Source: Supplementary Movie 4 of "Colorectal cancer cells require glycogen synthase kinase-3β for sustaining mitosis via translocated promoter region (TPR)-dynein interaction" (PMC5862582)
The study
The authors lower GSK3β activity or amount in human colorectal cancer cell lines, with the inhibitors AR-A014418 or SB-216763 or with siRNA, and examine cell division, centrosomes and spindles.

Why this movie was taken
It is the siRNA condition in a set of four live-imaging movies; the others are mock-treated, AR-A014418 and SB-216763. HCT116 human colon cancer cells stably expressing GFP-centrin 2 (green, a centrosome marker) were treated with GSK3β-specific siRNA. There is a single green channel in one panel, with no separate DNA or membrane marker. Imaging was by laser-scanning confocal microscope with a 60x objective; the methods give acquisition at 24 and 48 h after treatment, without saying which applies here. The legend gives "time interval, 16 hr; display rate, 1 frame/3 min"; how this maps onto the frames in the file is unsure. No clock or scale bar is seen in the frames supplied.

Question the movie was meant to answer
How do the GFP-centrin 2 signals and the cells carrying them behave over time when GSK3β is depleted?

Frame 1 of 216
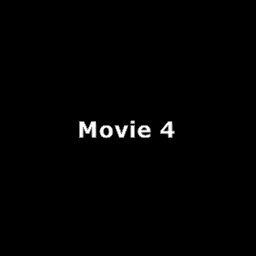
The system is a population of HCT116 human colon cancer cells, whose centrosomes organise microtubules and, in mitosis, build the two spindle poles. Each centrosome contains a pair of centrioles. Centrin 2 is a small calcium-binding protein concentrated in the centriole lumen, so GFP-centrin 2 should mark centrioles as tiny dots, over a fainter pool of unbound protein in the cytoplasm and nucleus that can reveal cell outlines. Normally a cell starts the cycle with two centrioles, duplicates them once in S phase, and separates the two pairs before mitosis so that each daughter inherits one pair.

GSK3β is a kinase with many substrates. In other cells it has been found at centrosomes and spindles, where it influences microtubule dynamics and chromosome alignment. Here siRNA lowers its amount gradually as existing protein turns over, so the cells may differ in how depleted they are. The movie can test whether centrin dots keep their normal number and position, and whether cells round up, divide and survive. Without a DNA marker, chromosome behaviour can only be inferred, and extra centrin dots need not all be working spindle poles.

This frame is only the title card, so it shows no cells and says nothing yet about their state.

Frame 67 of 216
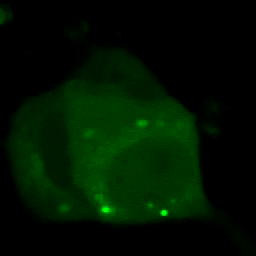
The first cells in view are in interphase: a tight, spread cluster whose nuclei look intact. The clearest is a large oval that holds less GFP-centrin 2 than the cytoplasm around it, with darker patches inside that are probably nucleoli. A darker, elongated region in the cell beside it is probably another nucleus, so the cluster holds at least two cells. None is rounded as in mitosis.

GFP-centrin 2 is concentrated in two bright spots near one side of the large nucleus, well apart from each other, with several dimmer spots around the same nucleus. A normal cell has two to four centrioles, usually close together, so this scatter could mean extra or separated centrioles. It could equally be centrioles of overlapping cells, out-of-focus dots or GFP-centrin aggregates, since without a membrane marker the spots cannot be assigned to one cell. With only the title card before it, this frame is a starting point, and cannot show whether GSK3β loss caused the pattern.

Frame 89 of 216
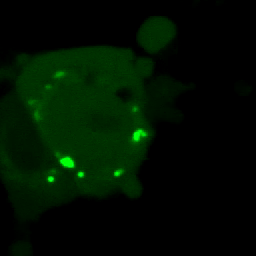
The large cell pulls in its edges and rounds up under a contracting cortex, which so far looks more like stress or early death than ordinary mitotic entry. It first pushes out broad, lobed arms, then retracts them, leaving bulbs on thin stalks and round blebs at the margin, as expected if actomyosin contracts while adhesions release. Its nucleus looks larger and its border fades, so the envelope may be letting GFP-centrin 2 in. Yet the dark patch inside it can be followed from the first cell frame to this one, so it is probably a nucleolus and not a chromosome mass; in mammals nucleoli disassemble as mitosis begins (PMC3347620). The neighbour's nucleus stays sharply outlined, and a dimmer third cell with its own round nucleus shows behind the large cell before slipping mostly out of view.

One spot grows early into a large body and stays that way, while later two spots on the opposite side give way to a lumpy cluster. These bodies look too large for single centrioles, so they may be clustered centrioles or centrin aggregates. Spots now surround the nuclear region, strengthening the case for abnormal centrin structures, but movement into focus may explain some new ones, and no spindle poles are demonstrated.

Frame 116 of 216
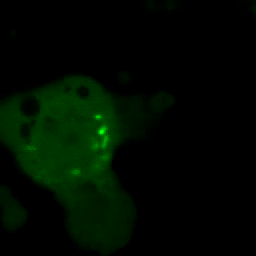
The large cell blebs violently throughout this interval without dividing. Its cortex pushes out cell-sized lobes that swell, shrink and re-form elsewhere, so actomyosin is still contracting and the membrane is probably still sealed, since GFP-centrin 2 stays in the cytoplasm. The cell body shrinks, and dark, GFP-free holes, probably vacuoles, multiply around a smooth central area that still contains the nucleolus-like patch. The nucleus has therefore probably not broken down, which favours stress or early death over mitosis or its failure; no furrow or ordered pair of poles appears.

The neighbour opens a large dark vacuole and loses its spread shape. It then leaves its place just as a rounded, dimmer cell with its own GFP-poor nucleus appears below the large cell. The large cell's vacuoles sweep round in the same direction, so the cluster probably turned and carried the neighbour there, though another cell entering the focal plane is possible. The dim third cell stays behind the large one.

The centrin spots ring the central region for most of the interval. Then the largest body stretches into a beaded rod, a double body appears on the opposite side, and finally a string of smaller, dimmer dots. Rotation could have carried the body across. The beads favour a cluster of centrioles or fragments coming apart, though tilt or focus could mimic this.

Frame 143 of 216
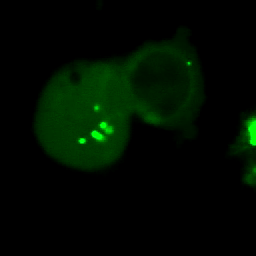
The large cell stops blebbing and settles into a smooth sphere of steady size. Its last giant lobe on the far side, uniform and without a nucleus, is drawn back early, so cortical contraction has relaxed, for now or for good, while retained GFP-centrin 2 suggests the membrane is still sealed. GFP now fills the cell almost evenly, with no nuclear outline and no clear chromosome shadow in this plane. That could be a dying cell going quiet or, less likely, a mitotic arrest; neither furrow nor division appears.

The scattered spots come together as a compact group of about five, including a rod-like doublet, and then barely change their arrangement; some outlying spots fade, perhaps out of focus. Clustered extra centrioles or aggregates both still fit.

The cell below the large one first shows a nucleus and two bright centrin bodies at their shared border. Its nuclear outline then vanishes in one frame and its dim cap comes and goes, so it has probably slipped out of the focal plane. The rounded cell beside the large cell, which I call the neighbour from here on, is a different one: the dim third cell that lay behind now comes into focus around a sharply bounded nucleus. It carries a small centrin dot at its outer edge and a larger bright body near the large cell that appears only in some planes, so its centrin pattern cannot be called normal.

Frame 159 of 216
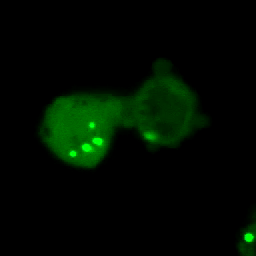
The large cell is now shrinking and condensing, which favours dying over a long mitotic arrest. It holds its size at first, then its area in the plane falls by about half while its diffuse GFP-centrin 2 brightens about 1.8-fold, as expected if water leaves through a membrane that still retains protein; in HeLa cells, persistent shrinkage is a pivotal part of apoptosis (PMC3430301). Both cells brighten as they shrink, so a change in depth or illumination may add to this. The outline turns angular, and near the end a round bleb enclosing a dark hole, probably the large vacuole, swells on the margin in one plane, so blebbing is restarting. Caspase activation is a guess here.

The centrin spots keep almost the same span as the cell shrinks around them, so they are probably held together or trapped in stiffening cytoplasm. The lowest spots fade and return, showing focus changes; the dimmer partners' disappearance therefore need not mean loss.

The neighbour shrinks too and extends blebs, and its nuclear border blurs. Its small dot leaves view while its larger centrin body returns, as depth changes would produce, so it may be following the same course. The neck between them thins as both shrink; because they were already separate nucleated cells, this is probably stretched contact, not cytokinesis.

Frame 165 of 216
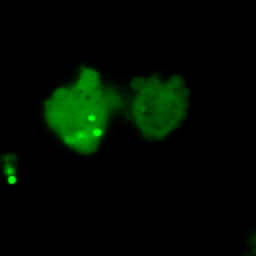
The large cell goes on with renewed blebbing, so its earlier calm was a pause. Its outline stays fairly smooth in the middle plane at first, while a round body hangs just beyond the margin where the vacuole-bearing bleb rose; this is probably the same bleb's tip at another depth, though a separate fragment is possible. Then a bulge near the small vacuoles swells into a knob filled with GFP-centrin 2. The neighbour blebs more, with many small lobes along its margin, fitting a similar dying course.

The large cell's lower centrin spots vanish, return in the same arrangement and blur again, which is focus change, not disassembly. The neighbour's small dot reappears briefly, so it was not lost earlier; its darker interior also comes and goes, leaving nuclear breakdown unproven.

A slender body with two bright spots joined by a thin strand sweeps past quickly. It is probably a drifting cell fragment, though a thin motile cell is possible; its spots cannot be counted as spindle poles.

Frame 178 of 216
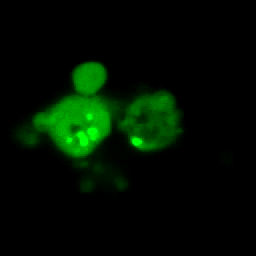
The large cell is in a second phase of vigorous blebbing, which strengthens the case for an active dying process, probably apoptosis. The knob near the vacuoles first shrinks, then a broad lobe carrying a small vacuole swells on the side away from the neighbour and is pulled back. Later the knob returns as a ball on a narrow neck, turns lumpy and rounds again, while another ball extends on a stalk. This cycling needs working actomyosin and ATP, and diffuse GFP-centrin 2 that is retained and still brightening suggests a sealed membrane. The necks could lead to apoptotic bodies, but detachment is unproven. Dim round bodies appear on the side where the lower cell slipped out of view, so they may be that cell's blebs and not fragments of the large one.

The centrin spots keep their basic layout through this upheaval, so they are probably anchored together. They broaden and gain a double body, more likely from focus than new centrioles.

The neighbour looks more vacuolated. Its larger centrin body returns at the margin where it was seen before, more strongly this time, so it is probably a lasting structure that was out of plane.

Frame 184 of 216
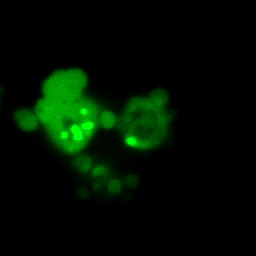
The large cell keeps blebbing, and the balls around it look detached in some planes but not in others. The neck of its ball-shaped bleb widens, the bleb collapses into a ragged taper, then it re-forms and swells into a broad, two-lobed dome, so cortical contraction and a sealed membrane probably persist. The stalked bleb on the flank first swells into a club, then becomes a ball with no visible link to the cell for several frames. It may be an apoptotic body pinching off, but a thin tether above or below the plane could still hold it. A smaller ball on the side facing the neighbour joins the cell as a shoulder in some frames and stands alone in others, so it is probably an attached bleb, and breakup of the cell is not shown.

The chain of small bodies beyond the cell fades and returns with focus, carries a bright centrin-like spot at one level and lies in a dim haze at another. It is therefore probably the blebbed surface of the cell that slipped out of view below.

The large cell's centrin cluster briefly shows just two spots, one near the margin, then regains its old layout. This is a focus shift, suggesting centrin bodies at several depths, not new centrioles. The neighbour keeps its large centrin body and blebs modestly, with no clear progression.

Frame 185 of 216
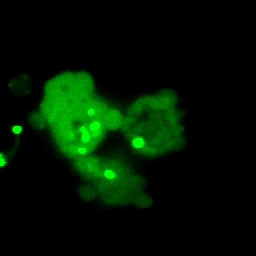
A third cell comes into view, and the small bodies beyond the large cell now look like its surface blebs. In a single frame they are replaced by one continuous, dim body with lobes at its edge and its own bright GFP-centrin 2 spot. That is too fast for fragments to fuse; the focal plane has probably moved into a cell lying at another depth. It occupies the place where the nucleated lower cell slipped out of view, so it is probably that cell and not a giant lobe of the large one, although no nucleus is clear in this plane.

The ball facing the neighbour again joins the large cell broadly, as expected of an attached bleb, so breakup is still not shown, though the cell still blebs.

The large cell's upper centrin group keeps its layout, while one lower spot fades and another appears near the margin, consistent with focus. The two-spot body on a thin strand is back, still unidentified.

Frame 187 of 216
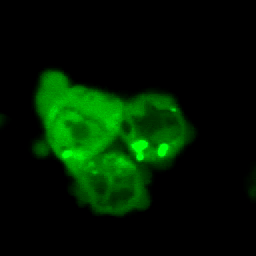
The cells have not rebuilt their interiors; the focal plane has probably moved to another depth, or there is a gap in recording, because all three change together in one frame after a nearly unchanged one. Just before, the large cell's far lobe rounds and swells and the third cell's margin bulges, so blebbing continues.

The new plane is informative. The third cell holds several dark, GFP-poor compartments inside a cytoplasmic rim, probably a lobed nucleus or vacuoles, which fits the nucleated lower cell seen earlier and argues against a giant lobe of the large cell. The neighbour contains a branched centrin cluster, a second elongated body and a small spot across the cell that matches its earlier dot, so abnormal centrin structures are not unique to the large cell, though amplified centrioles and aggregates still look alike.

The large cell shows a curved dark contour around a round darker patch, possibly a nuclear remnant with a nucleolus, or a vacuole. Its usual centrin group lies out of plane, with one bright body left near the margin; this is not evidence of centriole loss.

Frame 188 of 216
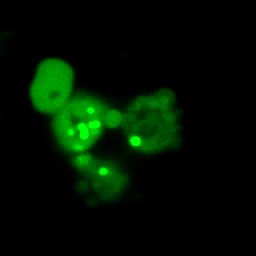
The large cell has not regained centrioles or shrunk abruptly. The focal plane has probably returned to near its earlier level, because its familiar centrin group reappears in one frame: an elongated body, a doublet and smaller separate spots. This supports the view that the previous frame sampled another depth, and that these bodies are held together through the blebbing. Their number still cannot distinguish extra centrioles from aggregates.

The far lobe now looks like a smooth, sharply bounded sac, in this plane not much smaller than the cell body. It contains diffuse GFP-centrin 2 and a small dark vacuole but no centrin spot, as expected if pressure drives fluid cytoplasm into a bleb while the centrin bodies stay behind. Its constricted base could precede pinching off, but separation is not shown.

The ball facing the neighbour again looks discrete, so its attachment varies with depth or time. The neighbour shows one large centrin body and a lumpy margin; the third cell shows one bright spot. Neither change demonstrates centrin loss.

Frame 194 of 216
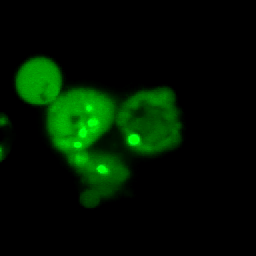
The large cell is still blebbing actively, and its giant far lobe ends as an almost perfect sphere. The lobe first leans over and joins the body broadly, becomes pear-shaped, then rounds up over the last two frames as its base narrows. Cortical tension and internal pressure would produce this shape. The lobe may be about to pinch off, though the broad neck just beforehand means a link outside this plane remains possible. The ball facing the neighbour merges into a shoulder of the large cell, supporting an attached bleb.

The large cell's centrin bodies keep their layout as single spots come and go with focus, so nothing suggests new centrioles. The third cell, whose centrin spot is now elongated, rounds up its own bleb.

The drifting object now shows several bright spots along a thin, curved rim around a dark interior. My earlier slender fragment was probably the edge of this body, perhaps a dead cell that lost soluble GFP-centrin 2 but kept its centrin bodies, or a heavily vacuolated one.

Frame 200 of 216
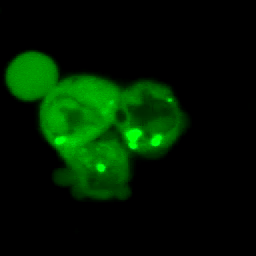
The giant lobe of the large cell now persists instead of being pulled back like earlier blebs. It turns pear-shaped once and re-rounds, so cortical force probably still acts on it, and it keeps its diffuse GFP-centrin 2, suggesting a sealed membrane. At one level it appears to join the cell body, which weakens my earlier idea that it was about to pinch off.

The interiors have not reorganised: the final plane closely repeats the one seen at frame 187. Its return, with in-between views on the way, favours changing depth over a recording gap. The large cell again shows the curved dark contour and one marginal centrin body, while the neighbour shows its branched cluster, second body and distant small spot. These layouts are therefore lasting, spread over several depths, though amplified centrioles and aggregates still look alike.

The drifting body shows up to three spots along its thin rim, then leaves view. No furrow or division appears.

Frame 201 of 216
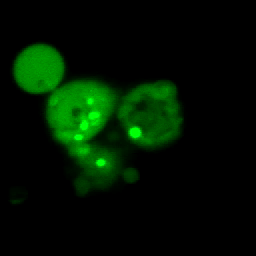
The cells have probably not changed their internal organisation: the focal plane appears to have switched back, as between frames 187 and 188. The large cell again shows its group of four main centrin bodies, while the curved dark contour and marginal body leave view. The neighbour's branched cluster becomes one round body, and its two other spots disappear. The repeat strengthens the view that these bodies lie at several depths, so one plane undercounts them, but it still cannot separate amplified centrioles from aggregates.

The giant lobe stays spherical, retains diffuse GFP-centrin 2 and shows its small vacuole again, fitting a sealed, pressurised bleb. It meets the large cell at only a narrow contact, so attachment remains uncertain. Around the third cell, marginal lobes now look like separate balls, probably blebs whose necks lie outside this plane, which warns against counting such balls as apoptotic bodies. A faint rimmed body beyond the cluster could be the drifting object returning.

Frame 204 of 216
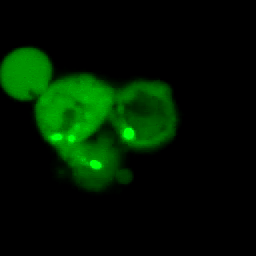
The giant lobe still deforms, so it is not a rigid remnant. It flattens into an oval, then narrows with a straighter side facing the large cell, and is round again by the end. Cortical force could do this, but a passive, fluid-filled sac pushed or turned by its surroundings would also re-round through surface tension. Its retained GFP-centrin 2 still suggests a sealed membrane; whether it remains attached is unresolved.

The large cell keeps its main centrin group until the last frame, when a rod-like body and a dot near the margin replace it. The third cell fades and then returns larger in that same frame, so the focal plane has probably moved to another depth; these two bodies are not newly formed spindle poles. One of the third cell's apparent balls is now absent and its margin is smoother there, consistent with an attached bleb. The neighbour keeps its large centrin body beside a broad GFP-poor interior, either nucleus or vacuole. No cell divides.

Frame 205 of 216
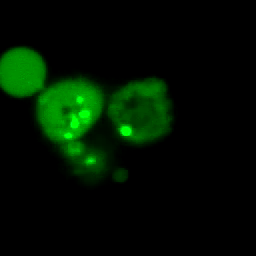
The cells probably have not changed their organisation in this single frame. The focal plane has switched back again, since the large cell regains its four main centrin bodies, including the elongated one, in nearly their former layout while the third cell dims. The rod and dot of the previous frame therefore belonged to a different depth, at least in part, and this group still looks anchored rather than newly formed. Amplified centrioles and aggregates remain indistinguishable.

The third cell's flank, continuous in the last plane, now appears as a separate ball beside the large cell. This supports attached blebs whose necks lie at another depth. The large cell and neighbour, which touched a frame ago, now show a clear gap, so their contact also depends on depth and its loss is not evidence of cytokinesis. The giant lobe stays spherical and retains GFP-centrin 2, with its vacuole out of view; its attachment is still unresolved.

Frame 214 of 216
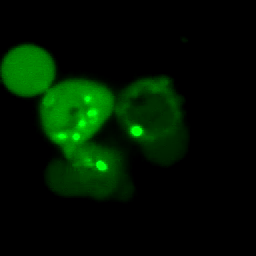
The neighbour and third cell seem to be entering a later stage of dying, in which they swell and no longer just bleb. Each puts out smooth, balloon-like lobes within the last two frames, and these enlarge from one to the next. At most a faint trace was visible beside the third cell earlier at a similar depth, so focus alone is an unlikely cause. The lobes hold much dimmer GFP-centrin 2 than the cell bodies, and the neighbour's rim dims too. Water entry diluting the protein, as in secondary necrosis after apoptosis, would explain this. Some signal remains, so full rupture is not shown, and slight depth change could contribute.

The large cell does not balloon, and its giant lobe stays spherical. As focus alternates, an intermediate plane shows the upper bodies together with the two marginal ones, giving at least five centrin bodies in apparently one cell. This supports abnormal centrin number or clustering, though aggregates remain possible. No cell divides.

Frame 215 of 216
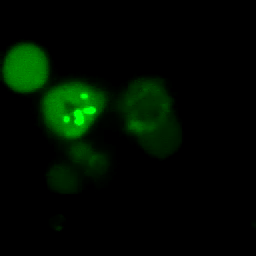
The two swollen cells keep their balloons, so ballooning is not just a trick of depth. The focal plane has probably switched again, since the large cell's upper centrin group returns and its two marginal bodies leave view. Yet the neighbour's smooth lobe persists with similarly weak GFP-centrin 2, and the third cell still has a dim rounded lobe, now appearing as one of three separate balls whose connections probably lie at another depth.

The neighbour's body has dimmed by more than focus readily explains: its rim is about a third dimmer than at a comparable depth four frames earlier, while the large cell and its giant lobe hardly change. Soluble GFP-centrin 2 is therefore probably being diluted as water enters, or is leaking out; one plane cannot tell which. In other cells, blebbing that gives way to membrane ballooning marks secondary necrosis, with release of cell contents (PMC5216131). Its large centrin body is blurred, which focus alone could explain.

The large cell and its giant lobe retain bright, diffuse GFP-centrin 2, so they have not followed the same course. The middle centrin body appears double beside a small separate spot; together with the marginal pair, this raises the probable count to six or more, but centrioles and aggregates remain indistinguishable. No cell divides.

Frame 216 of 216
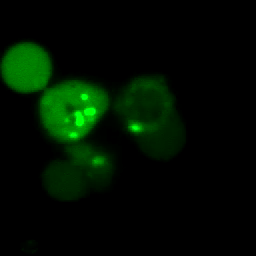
The three cells end the movie undivided, two of them still ballooned. The neighbour's smooth lobe and the third cell's dim balloon both look slightly larger, but so do the large cell and its spherical lobe, so a shift in focal plane explains this better than further water entry. The neighbour's body stays dim, its rim nearly 40% below its level four frames earlier at a similar depth, while the large cell keeps its brightness. That fits lasting dilution or loss of soluble GFP-centrin 2. The third cell's separate-looking balls now join around a centrin spot, supporting attached lobes. The neighbour's centrin body sharpens again, so its earlier blur was focus, not loss.

This intermediate depth shows the large cell's upper group and a marginal body together: about six GFP-centrin 2 bodies in one apparent cell, more than the normal two to four centrioles. That supports abnormal centrin structures, though amplified centrioles, fragments and aggregates cannot be told apart.

Overall, the cells rounded, blebbed and probably began dying, with no spindle or cleavage furrow shown. In the mock-treated movie a cell rounds, divides and leaves two nucleated daughters, so imaging does not by itself always block division. With so few cells, and no measure of knockdown here, GSK3β loss remains the likely but unproven cause.

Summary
Centrin 2 sits in centrioles, which cells normally duplicate once per cycle and share between two spindle poles. Here three siRNA-treated HCT116 cells round, bleb and probably die without visibly dividing. I give times as frames, because the real interval is uncertain.

At frame 67 the cells are spread and in interphase, and GFP-centrin 2 spots are scattered around the large nucleus. By 89 the large cell rounds, and by 116 it blebs violently, still with a nucleolus-like patch, so it probably has not entered mitosis. One nucleated cell rounds below it and slips out of focus by 129, probably to return as the third cell at 185; another, dim at first behind it, becomes the neighbour. The large cell is a quiet sphere by 143. By 159 its area has halved and its GFP-centrin 2 has brightened about 1.8-fold. Blebbing resumes from 158. By 194 a giant lobe has become spherical, and it persists. By 214 the neighbour and third cell grow dim balloons, probably by taking in water, and by 216 the neighbour's body has lost over a third of its brightness.

Repeated focal switches (such as 187–188 and 200–201) expose different centrin bodies, so changes in spot number there are not centriole gain or loss. Retained diffuse GFP-centrin 2 suggests that the large cell's membrane stays sealed to the end.

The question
The movie answers this partly. The cells carry bright, enlarged or clustered GFP-centrin 2 bodies, followed by rounding, blebbing and probable death. About six bodies appear in one apparent cell at 216, against two to four normal centrioles, and the neighbour has a branched cluster plus two other bodies at 187. Spots are already scattered at 67, before rounding.

In the mock-treated movie, a cell shows two small, close centrin dots, rounds, divides about 30–35 frames later and leaves two nucleated daughters. The siRNA cell stays undivided for 127 frames after rounding. The contrast supports an effect of the treatment, but it rests on very few cells, and knockdown is not measured here.

The movie cannot separate amplified centrioles, fragments and aggregates. In U2OS cells, excess centrin 2 foci made by overexpressing CDC25B were partly immature centriole precursors (PMC3698172), so extra spots need not be working poles. Nor can it show multipolar spindles or exclude an earlier failed mitosis, since DNA and microtubules are unmarked.

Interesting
The large cell's centrin bodies roughly keep their arrangement through condensation and renewed blebbing (159–216). They may be linked, or trapped in stiff cytoplasm. I am fairly sure of the layout but not its cause. Z-stacks with centriolar, linker and pericentriolar markers, plus electron microscopy, would show what they are; photobleaching would test protein exchange.

The giant lobe stays filled with diffuse GFP-centrin 2 but shows no centrin spot (201, 216). It may be a sealed bleb that lost its contractile cortex, or a detached body. I am confident it persists but unsure it is attached. Membrane and actin markers, and photobleaching to see whether protein flows from the cell, would tell.

The neighbour and third cell balloon while the large cell does not (214–216), so deaths may progress at different rates or by different routes. Ballooning after blebbing fits secondary necrosis in other cells (PMC5216131), but here that is a guess. A caspase reporter, propidium iodide and a caspase inhibitor would test it, alongside non-targeting siRNA and unilluminated controls.

